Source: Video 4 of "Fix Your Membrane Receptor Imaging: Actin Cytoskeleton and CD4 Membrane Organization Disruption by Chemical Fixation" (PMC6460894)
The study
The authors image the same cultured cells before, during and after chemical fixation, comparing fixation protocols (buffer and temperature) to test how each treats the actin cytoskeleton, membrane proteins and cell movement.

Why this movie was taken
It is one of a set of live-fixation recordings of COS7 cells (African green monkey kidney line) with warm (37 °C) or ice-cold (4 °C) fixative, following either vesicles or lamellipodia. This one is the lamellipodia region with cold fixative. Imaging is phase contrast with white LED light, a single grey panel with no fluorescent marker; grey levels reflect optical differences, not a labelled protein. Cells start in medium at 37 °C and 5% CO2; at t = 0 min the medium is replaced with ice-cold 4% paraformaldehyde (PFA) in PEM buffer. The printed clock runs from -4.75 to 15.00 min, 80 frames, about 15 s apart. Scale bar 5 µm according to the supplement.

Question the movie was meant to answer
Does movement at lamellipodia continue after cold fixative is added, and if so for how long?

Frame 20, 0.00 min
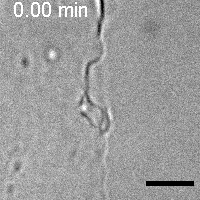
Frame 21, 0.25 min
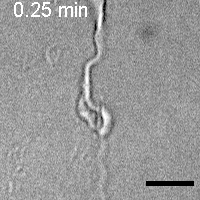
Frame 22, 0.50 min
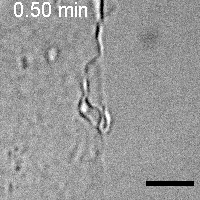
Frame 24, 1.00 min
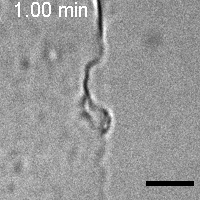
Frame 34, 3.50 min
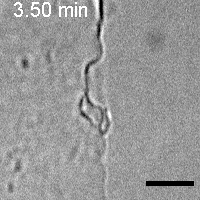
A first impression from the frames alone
A phase-bright vesicle loses its contrast minutes after the cell has stopped moving in PFA. Frames: the body is a strong round bright spot at 0.00 min and weaker by 0.75-1.25 min. It is faint at 2.00 min, nearly absent at 2.50 min, and replaced by a faint dark elongated smear at 3.00-3.50 min. It is still bright at 0.50 min, when the focus gives sharp, thin ridges much like those at 3.00 min. At 3.00 min it is dark, although neighbouring edges and the dark granule are as sharp or sharper. Focus alone is therefore a poor explanation. Established: a phase-bright body usually has a lower refractive index than the cytoplasm, as a fluid-filled vacuole does. Inference: the vacuole leaked, collapsed or equilibrated while the cortex was already locked. This would mean fixation has at least two clocks, seconds for movement and minutes for membrane compartments.

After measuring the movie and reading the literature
A vesicle vanishes abruptly in an already-fixed cell
More than two minutes after fixative had stopped visible movement, one bright vesicle-like body in a cell lost its contrast within about 30 seconds while its surroundings kept the same position and focus; whether it burst or shifted out of focus is untested.

The deciding tests, a z-stack and a membrane or fluid marker through fixation, cannot be run on this movie; what follows is an observation whose cause is open.

A small bright body behind the margin of this COS7 cell moves inward from the ruffling zone before fixative, as a new macropinosome would. Cold PFA arrests it with the margin. The first reader saw it fade over minutes and inferred a leaking vacuole.

The loss of contrast is real, but it is a step. Contrast is near level from 1.00 to 2.25 min (amplitude 0.95-1.18), 0.31 at 2.50 and absent at 2.75 min. Across those frames the edge correlation stays at 0.961-0.963, and the visible refocus comes one frame later. The difference image has one strong negative change in the cell area, -38 grey levels against sd 3.0; the next is -8.7. Of 6 compact bodies, only this one steps. The dark smear said to replace it was there already.

One measurement cuts against a complete loss: when focus changes at 3.00 min, contrast partly returns (0.18-0.56) and then goes again by 5.00 min. A remnant stays, or the body itself shifted in depth.

In the warm vesicle movie, one granule of 142 compact features vanishes at 5.75 min and stays gone; another body loses about 40% at 13.0 min, below the detector threshold. The warm lamellipodia movie gives 0 of 18; the cold vesicle movie 0 of 92, testable only from frame 42. Such events are rare, and no general minutes-long clock for membrane compartments is shown.

I put abrupt compartment change at about 50% and a depth shift or detachment of the body alone at about 40%. Brightness does not establish a watery interior, since granules in Video 3 invert with focus. A second small body also fades before fixation, so disappearance is not by itself a mark of fixation.

The paper says features become static within 30 s and blames focal or thermal shifts for later fluctuations. Figure 5H shows the body early and not at 600 s, unremarked; Figure 6 and the supplement add nothing. The nearest work, PMC6288139, reports fixation-made plasma-membrane blebs vanishing between frames, read as bursting. What is left as new is one pre-existing internal body doing something similar, with one comparable granule in the warm movie. A z-stack with fluid-phase dextran and a membrane dye through fixation would separate rupture from a depth shift.

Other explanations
1) The body alone moved in z or came off (loose vesicle, surface-attached particle), about 40%. For: abrupt; contrast partly returns at 3.00 min when focus changes, as a small z shift would give; the Movie 1 granule leaves no trace. Against: intermediate frame in place at 2.50 min; the later sweep from frame 31 to 38 never brings amplitude above 0.56; no lateral move seen. Not excluded. Frame 21's extreme focus is never revisited, so the sweep is not a full z-stack.
2) Whole-field focus drift, about 3%: edge unchanged across the step, and the body still absent in edge-matched later frames.
3) Gradual leak or refractive-index equilibration, as first proposed, about 5%: plateau-then-step is against it. One Movie 1 peak at (112,65) does fade slowly, 56 to about 13 over 15 min, but slow field drift could do that.
4) Processing artefact (bleach or drift correction, splice), about 2%: background, edge and other bodies are unaffected.

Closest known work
Nearest, opened at passages: PMC6288139 (Huebinger 2018). During aldehyde fixation, plasma-membrane blebs in HeLa cells disappear between two frames even at 10 s sampling, read as bursting; with 4% FA cytosolic protein still diffuses after 60 min. Same: abrupt loss of a membrane-bound structure minutes into fixation. Differs: blebs made by the fixative, fluorescence, HeLa. Left as new: a pre-existing, inward-moved body losing contrast in one step, one case here.
PMC4591358 (opened): ER blebs into Chlamydia inclusions within minutes of 4% PFA. Same: internal membranes still change. Differs: gain of material.
PMC10521345 (opened): PFA blebs, dendritic vacuoles and permeabilisation in slices at 90 min or more. Differs in time and direction.
PMC6716545 (opened, mostly abstract and introduction): fixation raises single-cell permeability; no organelle events.
PMC2645674, PMC9817179 (search results only): incomplete or altered fixation.

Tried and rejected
Whole-field focus drift: rejected by edge matching. Gradual fade: rejected by the time course. New dark smear: rejected, present at 0.75 min. Low refractive index from brightness alone: rejected.
Unbiased per-body detector: Movie 1 gave 6 hits of 142. Five were not counted: (38,126), (90,110), (84,122) and (32,125) at frames 26-28, during settling of focus and recovering later; (79,134) at frame 37 did not recover (29 to 12) but is weak and was not inspected closely. Only (168,99) is a complete lasting loss. Movie 2 0/18, Movie 3 0/92 (frames 42-80).
Earlier census of 628 local extrema (includes halos) gave 2 below 0.4 of early value: (168,99) and the slow (112,65).
Movie 3 (97,79), (161,90) and Movie 1 (11,104), (33,124) fluctuate with focus; Movie 3 (169,117) sits on blurred edge texture.
A live-cell baseline rate of such losses could not be measured because bodies move; a second small bright body also fades before fixation, by about -2.5 min, so loss of visibility is not unique to fixed cells.

